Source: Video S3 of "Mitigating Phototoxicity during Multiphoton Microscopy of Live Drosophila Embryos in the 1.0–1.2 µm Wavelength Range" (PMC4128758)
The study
The authors use third-harmonic generation (THG) microscopy, which needs no stain, to image living Drosophila embryos and test how imaging rate, wavelength and pulse duration affect development.

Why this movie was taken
It applies imaging settings chosen from those tests. An unstained wild-type embryo is imaged in 3D during stages 5–8 (cellularization and gastrulation). The single THG signal is shown in a dark-red to yellow-white colour scale; there is no fluorescent marker. The paper links contrast around the cellularization front to lipid droplet concentration. Excitation 1180 nm, 100 fs pulses; stacks cover about half the embryo, 57 s per stack, one every 2 min, 0.75 µm pixels, 2 µm between planes. One panel, but the view changes: it opens on a lengthwise section and ends on a transverse slice of the half-embryo. Playback may therefore not be one continuous time course, and it is unsure whether all views are of one embryo. No clock or orientation labels. The caption gives the scale bar as 100 µm, which seems too large for the embryo; its length on screen changes with the view.

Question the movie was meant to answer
What tissue shape changes can be seen in 3D, without labels, during these stages?

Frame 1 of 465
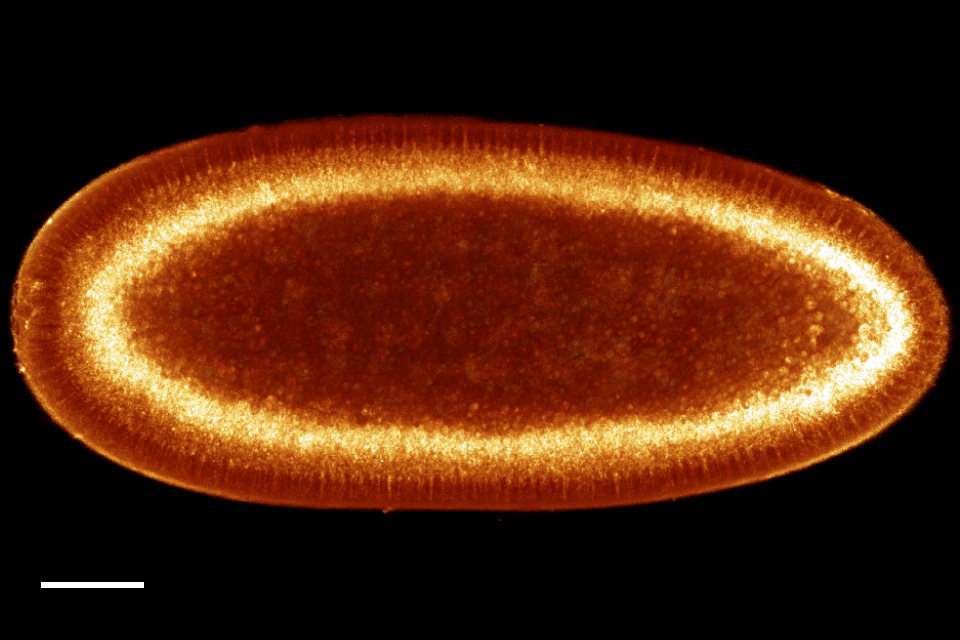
This Drosophila embryo is a syncytium turning into an epithelium. Roughly 6,000 nuclei, known from other work, line the cortex around a central yolk mass. During cellularization, plasma membrane grows inward between them, guided by an actomyosin front and fed by membrane delivery, and makes one sheet of columnar cells. Gastrulation then folds that sheet, as apical myosin constricts ventral cells to internalize mesoderm and the germ band extends. The movie asks whether these shape changes can be followed in 3D without labels. THG arises at optical interfaces and is strong from lipid droplets, so native lipid serves as the contrast.

The embryo appears to be in stage 5, probably well into cellularization. Its droplets form a continuous bright band beneath a dim, droplet-poor cortex, which fits the known net basal transport of droplets along microtubules by kinesin and dynein at this stage. Thin radial streaks cross the cortex at regular, cell-like spacing; they are probably the spaces or new lateral membranes between neighbouring nuclei, though the membrane tips cannot be resolved here. The yolk interior is dimmer and holds scattered round bodies, probably yolk vesicles. The layer is smooth all the way round, with no furrow in this section, so gastrulation has not visibly begun.

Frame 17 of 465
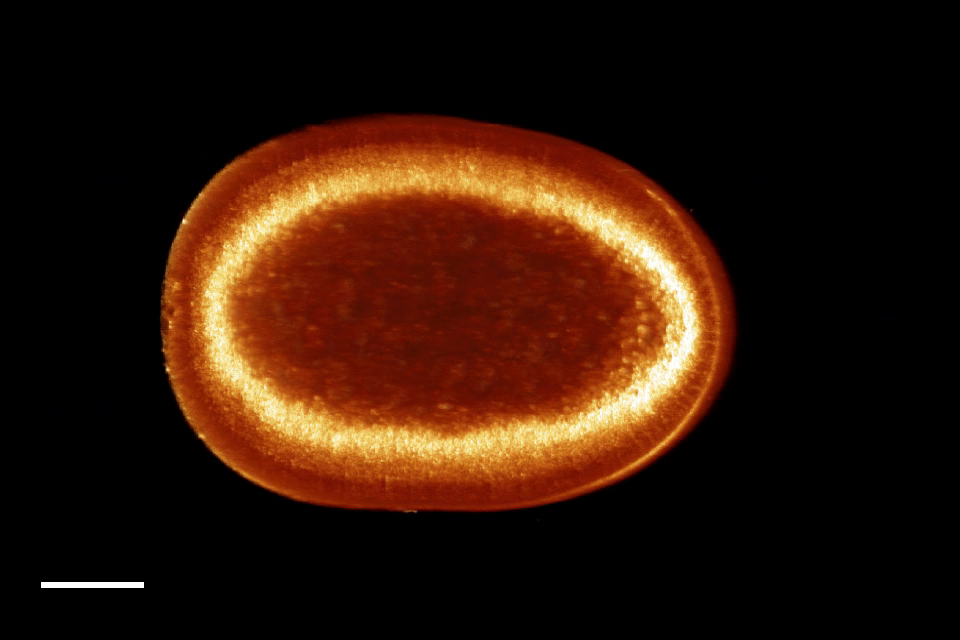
The embryo has not visibly developed over this interval; it still looks like a cellularizing blastoderm. Its apparent shortening by roughly 40% at unchanged width reflects the 3D view turning. A yolk-filled embryo confined in its vitelline envelope could not lose that length without bulging elsewhere. The same round bodies, probably yolk vesicles, also keep their arrangement inside the narrow pole, and the lipid-droplet band stays unbroken, with no sign of inward folding. The radial streaks between prospective cells become harder to see because the cortex is now viewed obliquely, so this is not evidence that membranes retract.

At the narrow pole, the outer surface now comes into view beyond the cut section, smooth where visible. At the blunt pole, a few small rounded bodies sit at the edge of the cortex. They could be pole cells, the germline precursors that form at the posterior before somatic cellularization, and the blunter shape fits a posterior end, but without a marker this is tentative.

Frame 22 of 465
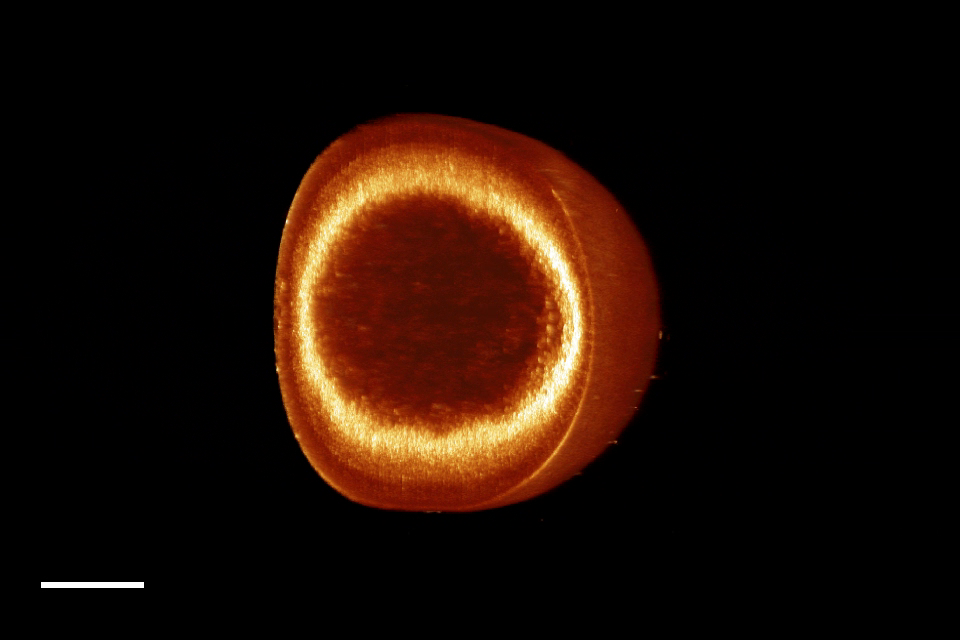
The embryo shows no developmental change here. It remains a cellularizing blastoderm, still being turned in the 3D view: its length foreshortens further while its width holds, and the small rounded bodies at the blunt pole keep their positions, so they are not migrating. The lipid-droplet band narrows only along the foreshortened axis, toward the two poles, so this is not evidence of droplets moving or cells shortening.

The turn does expose more of the blastoderm's outer surface toward the narrow pole. That surface is smooth and dim, consistent with a droplet-poor apical cortex and with droplets concentrated beneath it. No groove crosses the exposed part. If this pole is anterior, as the tentative pole cells opposite suggest, a cephalic furrow, which in other embryos forms at gastrulation onset about a third of the way back from the head, is not evident on this side. This supports a pre-gastrulation stage, although a shallow early fold could be missed.

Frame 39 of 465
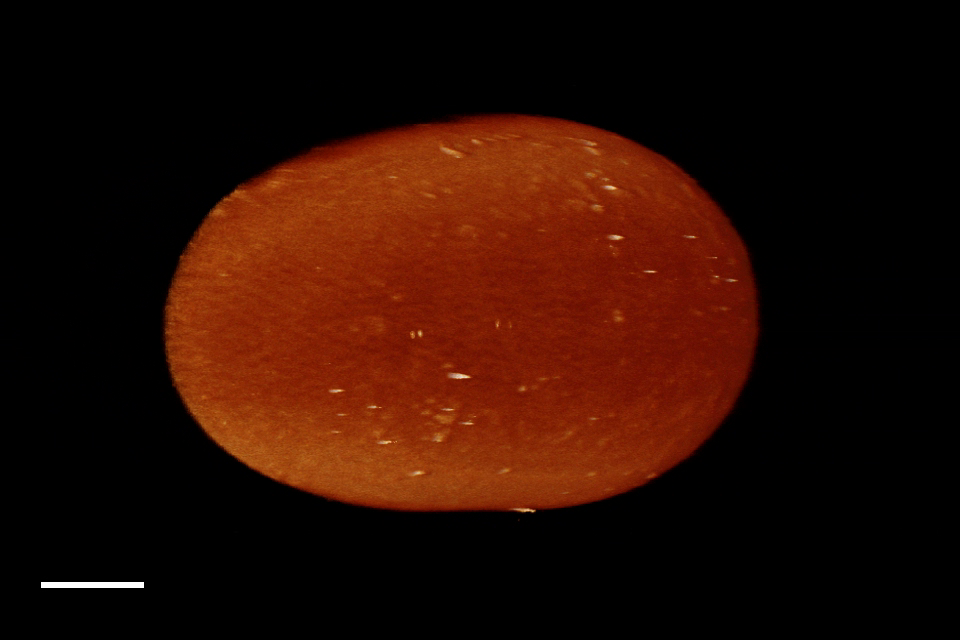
The embryo still shows no developmental change. The 3D view has turned past edge-on to the outside of the imaged half, so its apparent shrinking and re-lengthening is not growth. The bright lipid-droplet band has gone from view because it lies beneath the surface now facing us, not because droplets were consumed or dispersed.

This outer face adds to the evidence for a pre-gastrulation stage: it is broad and smooth from pole to pole, with no cephalic furrow across it and no ventral furrow along it. The outermost signal may come largely from the vitelline envelope, however, which could stay smooth over a shallow fold. Scattered bright specks keep their spacing as the view turns, so they are probably fixed on the envelope rather than being moving cells.

The blunt pole shows no clear cluster of rounded cells from this side, which somewhat weakens the earlier pole-cell suggestion, though the envelope could hide them.

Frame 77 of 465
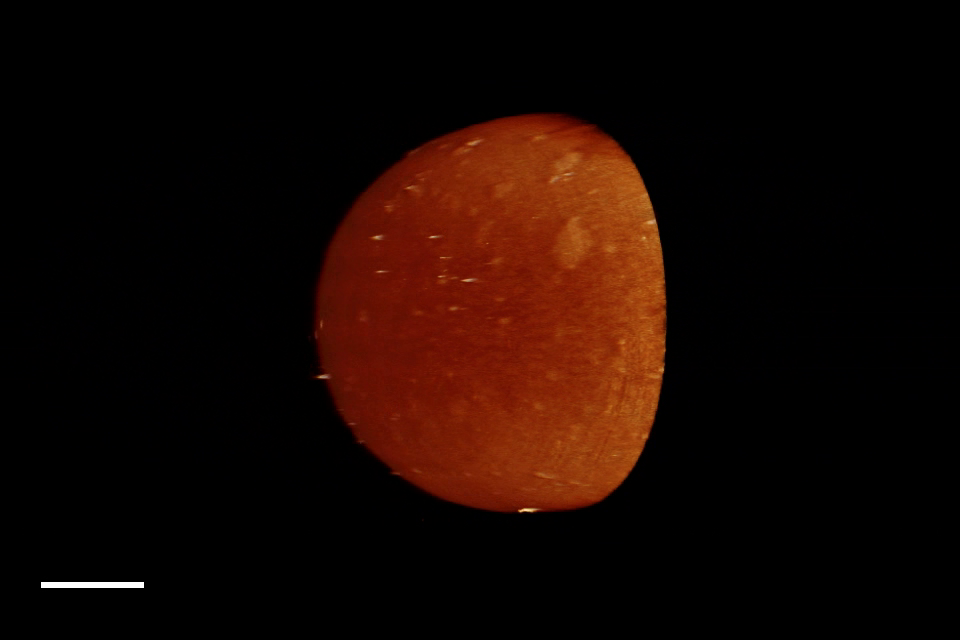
The embryo still shows no developmental change, but turning its outer face squarely toward us midway through this interval revealed the blastoderm's cellular mosaic. Small dark spots, evenly spaced and of similar size, fill the middle of that face. Each is probably a nucleus or prospective cell, with brighter material or boundaries between neighbours. Signal from the cell layer therefore does come through, so the earlier concern that the envelope dominates this view now looks overstated.

The mosaic shows no groove or band of crowded, narrowed cells, as expected before apical constriction and folding begin, although this covers only one side. It fades again as the surface tilts, which is not cell loss.

The blunt pole has now swung toward us, foreshortening the embryo almost end-on. Shallow dark notches crossed its rim during the turn; they could be gaps among pole cells, but no distinct cluster is resolved. Pale patches near this pole turn with the surface and are probably on the envelope.

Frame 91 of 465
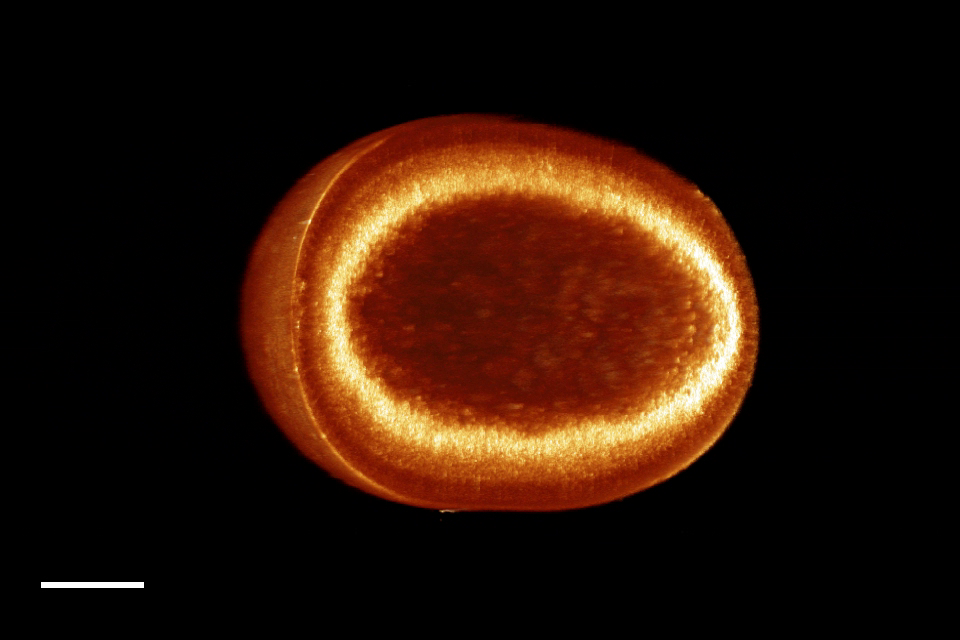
The embryo still shows no developmental change. The view has turned past edge-on, so the cut face is open again and the cellularizing blastoderm shows the same layers as at the start: a dim cortex, a continuous lipid-droplet band and a darker yolk. The band's return, unbroken around the yolk, supports the earlier reading that it was only hidden.

Droplets seem most crowded at the band's inner side, next to the yolk, and thin out toward the surface along the flanks. That gradient is what net basal transport would leave, although one section cannot show the movement. Small round bodies, probably yolk vesicles, again line the inside of the band at the narrow pole. No indentation interrupts the layer.

At the blunt pole, a thin bright line follows the edge of the cut, probably the envelope or the interface just beneath it. Fine granules lie inside it, but no pole cell cluster is clearly resolved, so that identification remains open.

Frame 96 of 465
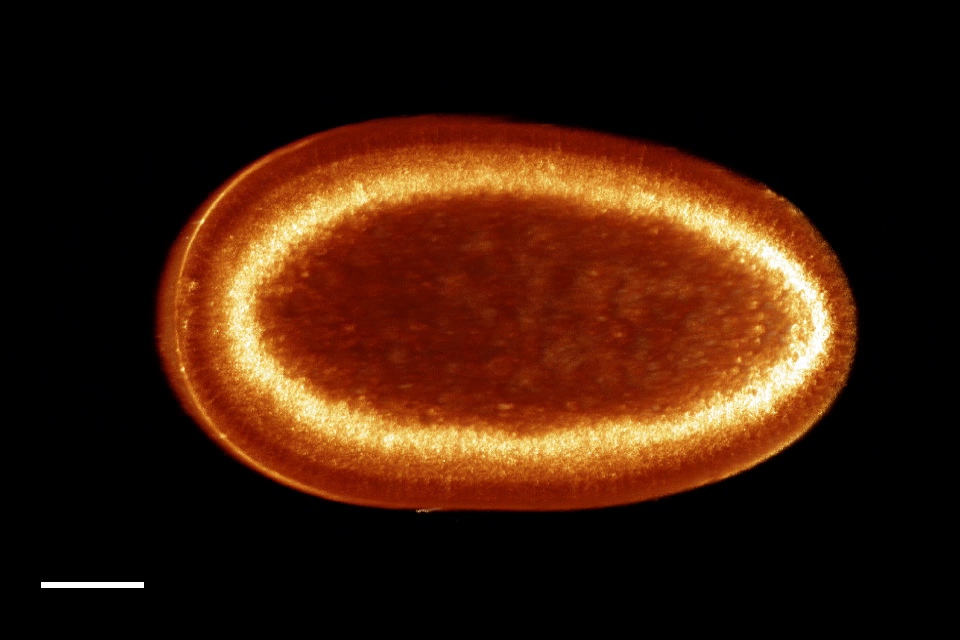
The embryo shows no developmental change and remains a cellularizing blastoderm. Its apparent lengthening by about a third is the cut face turning back toward us, since its width holds and the small bodies inside the narrow pole, probably yolk vesicles, spread apart only along the long axis while keeping their arrangement. This is not germ band extension, which in other embryos rearranges cells within an embryo whose overall length is fixed by its envelope.

As the poles become less foreshortened, the cortex at the narrow pole again shows regular radial streaks, crossing from the lipid-droplet band toward a finely beaded rim. Their return supports the earlier reading that oblique viewing, not membrane retraction, had hidden them. The repeating pattern fits one columnar cell forming around each nucleus.

The droplet band is still continuous and uninterrupted at both poles, so no fold has visibly begun in this section. A few granules remain under the thin bright line at the blunt pole, too few and indistinct to settle whether they are pole cells.

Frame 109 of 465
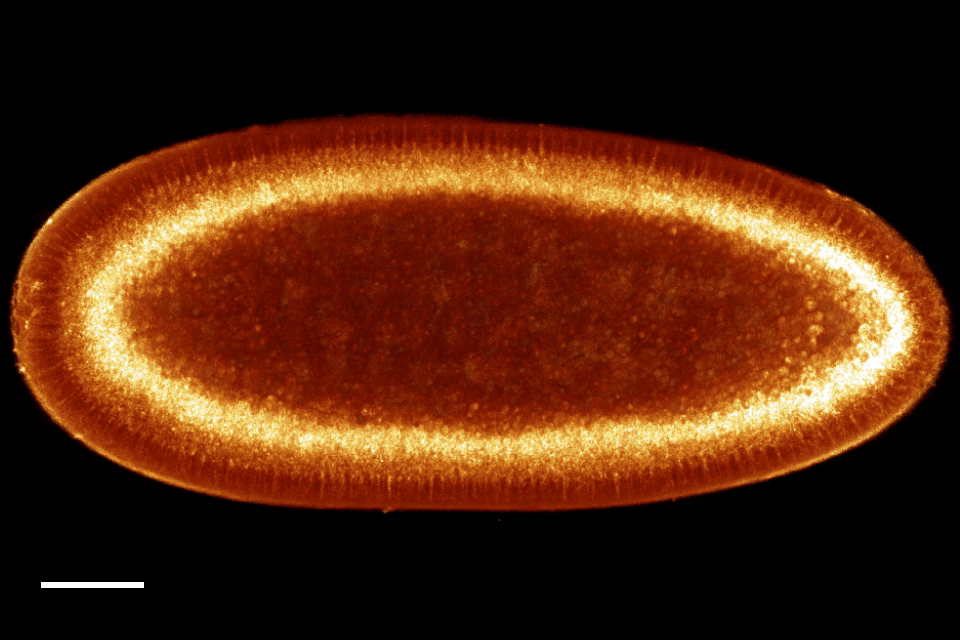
The embryo shows no developmental change and is still a smooth, unfolded blastoderm, with its full length restored as the section turns square to us. Radial streaks now stand out along both flanks as well as the poles, rising from the lipid-droplet band into the dim cortex. If the embryo is about 0.5 mm long, as is typical, they are spaced by several micrometres, which fits one nucleus or forming cell between neighbouring streaks. The streaks may mark droplets or membrane in the narrow gaps between nuclei, and THG alone does not separate these.

At the blunt pole, granules and small curved outlines sit between the surface and the streaked cortex. Their position outside the epithelium modestly strengthens the pole-cell reading, and so a posterior identity, without settling it. The bright line there merged with the embryo's rim, so it marks the cut edge of the envelope or underlying interface, not an internal membrane.

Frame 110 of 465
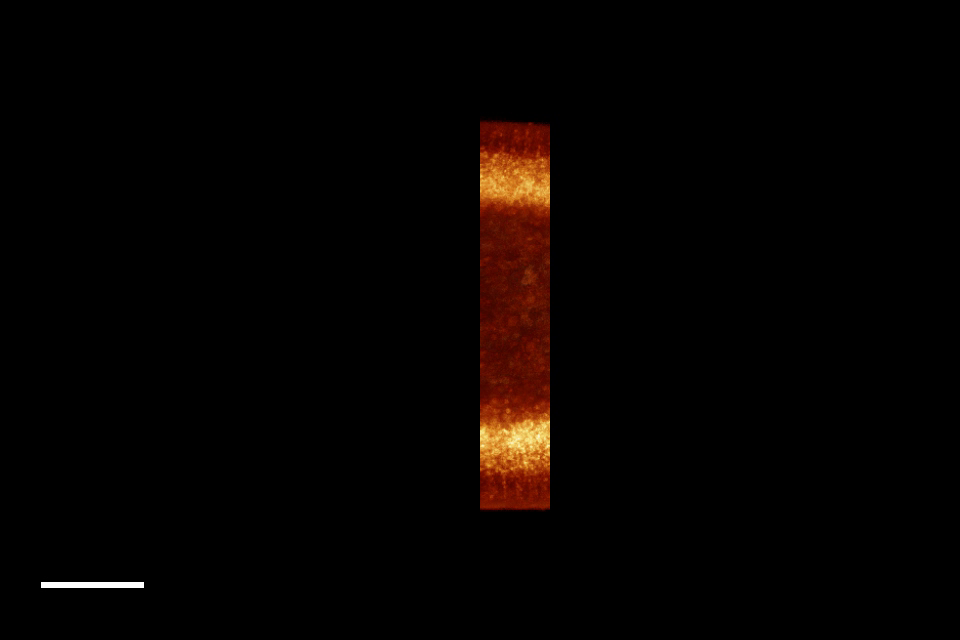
The embryo shows no developmental change. The view has been cut down to a short slab of its trunk, so the missing poles are not tissue loss. On both flanks the slab keeps the same order and depth of layers as the full section just before: dim streaked cortex, lipid-droplet band, then yolk. This match suggests the same embryo at nearly the same moment, still cellularizing and unfolded.

If the embryo is about 0.5 mm long, the slab spans roughly 35–40 µm, only about six forming cells along the head–tail axis. Turned end-on, such a slab would show the epithelium around the trunk's circumference. That is the direction in which ventral cells, in other embryos, constrict apically and fold inward as the ventral furrow.

The droplet band is brighter on one flank, as it was in the full section. Without orientation labels, this cannot be read as a dorsal–ventral difference, and uneven optical signal could also explain it.

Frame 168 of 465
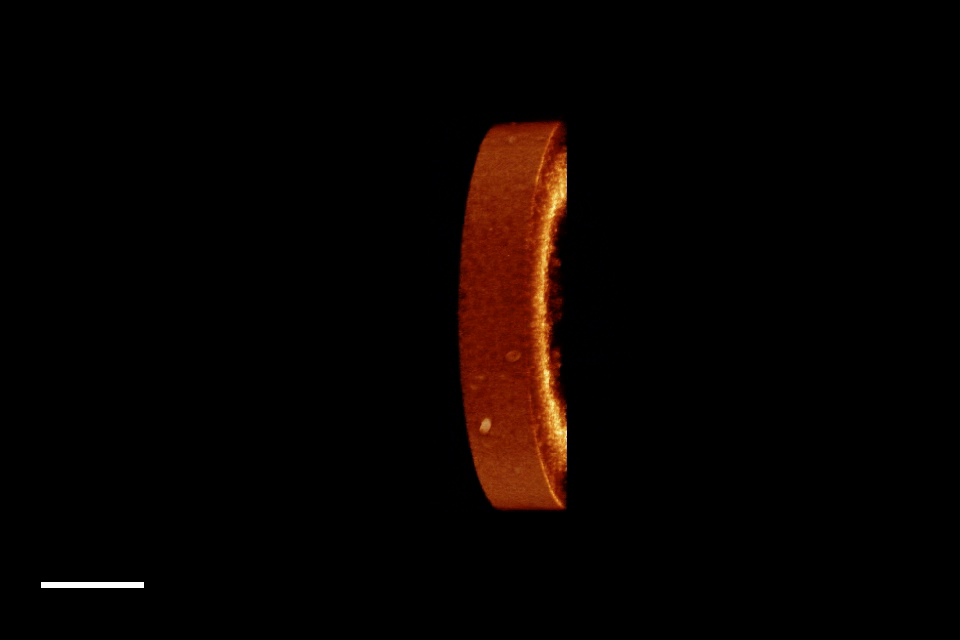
The embryo shows no developmental change, but its trunk, now turned end-on, reveals the cellularizing blastoderm around half the circumference. A dim cortex, the lipid-droplet band and darker yolk form concentric, unbroken arcs, so the inward sorting of droplets is not confined to one flank. No group of cells flattens or indents the arc, so a ventral furrow has not visibly begun here, although the ventral midline could lie in the unimaged half.

Fine streaks cross the cortex at mid-arc, as expected for forming cells. Within the band, however, streaks run parallel rather than fanning out radially, so blur along the imaging axis probably exaggerates them. The black centre is probably yolk with too little signal to display, not a cavity.

As the outer face turns toward us, evenly spaced dark spots reappear, supporting the nuclear or cellular mosaic. The oval bodies project beyond the surface in profile, strengthening the reading that they sit on the envelope.

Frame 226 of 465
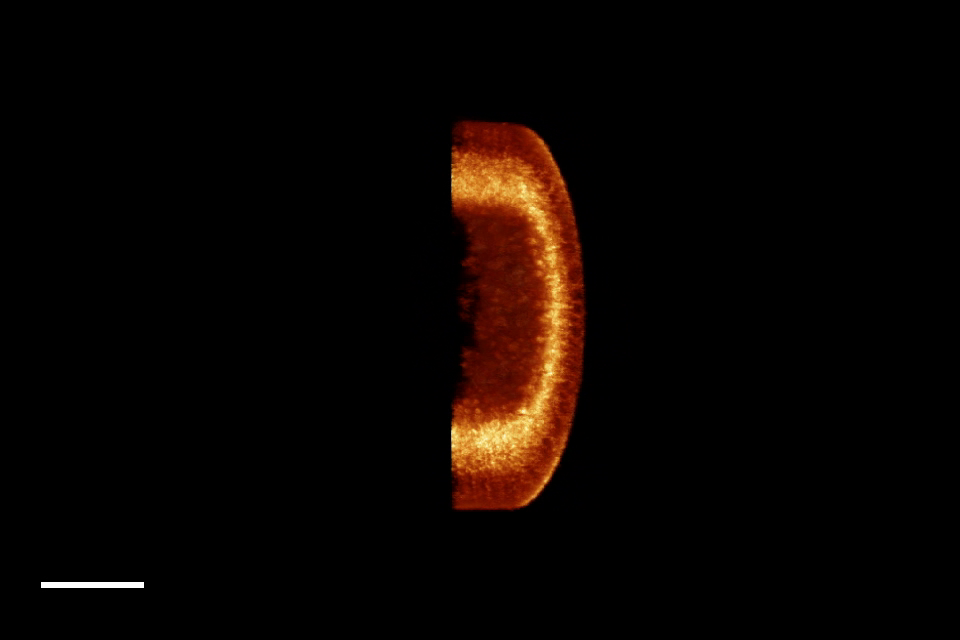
The embryo shows no developmental change. The trunk slab shows its opposite end midway through this interval, then passes edge-on so that the first end is coming back into view. That second cross-section has the same order of cortex, lipid-droplet band and yolk. Droplet sorting and the unfolded epithelium therefore match at both ends of this short segment. The smooth arc has no notch or flattened patch, although the unimaged half could still hide a ventral furrow.

Along the flanks, if the embryo is about 180 µm wide, the dim layer outside the droplets is roughly 15 µm deep, which would hold a row of elongated nuclei and fits cellularization under way. The band is granular there, as crowded droplets should look. Its apparent thinning around the arc is foreshortening.

The yolk now shows dim, scattered granules that fade irregularly toward the centre, supporting the reading that the dark middle is weak signal, not a cavity. The oval bodies passed in profile outside the embryo's edge, so they are almost certainly external.

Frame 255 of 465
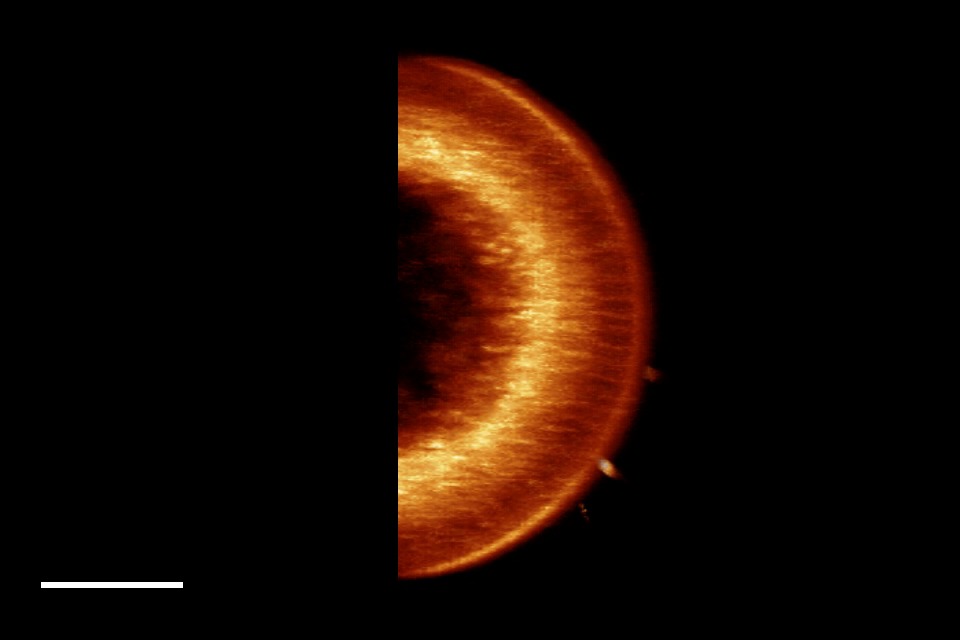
The embryo shows no developmental change and is still a cellularizing, unfolded blastoderm. The trunk slab turns square to us and is then magnified, so neither its rounding nor its enlargement is growth. The lipid-droplet band recovers its thickness at mid-arc as the foreshortening goes, supporting the earlier reading that its thinning was not droplet loss.

In this nearly true cross-section, dark, elongated spaces now stand out beneath the mid-arc surface, divided by thin radial streaks. If the embryo is about 180 µm wide, the streaks are roughly 5–6 µm apart, so each space is probably one elongated nucleus in its forming cell. Axial blur lengthens them here, so cell height is better judged at the flanks. At that width, the scale bar would be close to 50 µm.

No patch of the arc flattens, narrows or indents, giving a pre-furrow baseline against which ventral constriction would show, if the ventral side lies in this half.

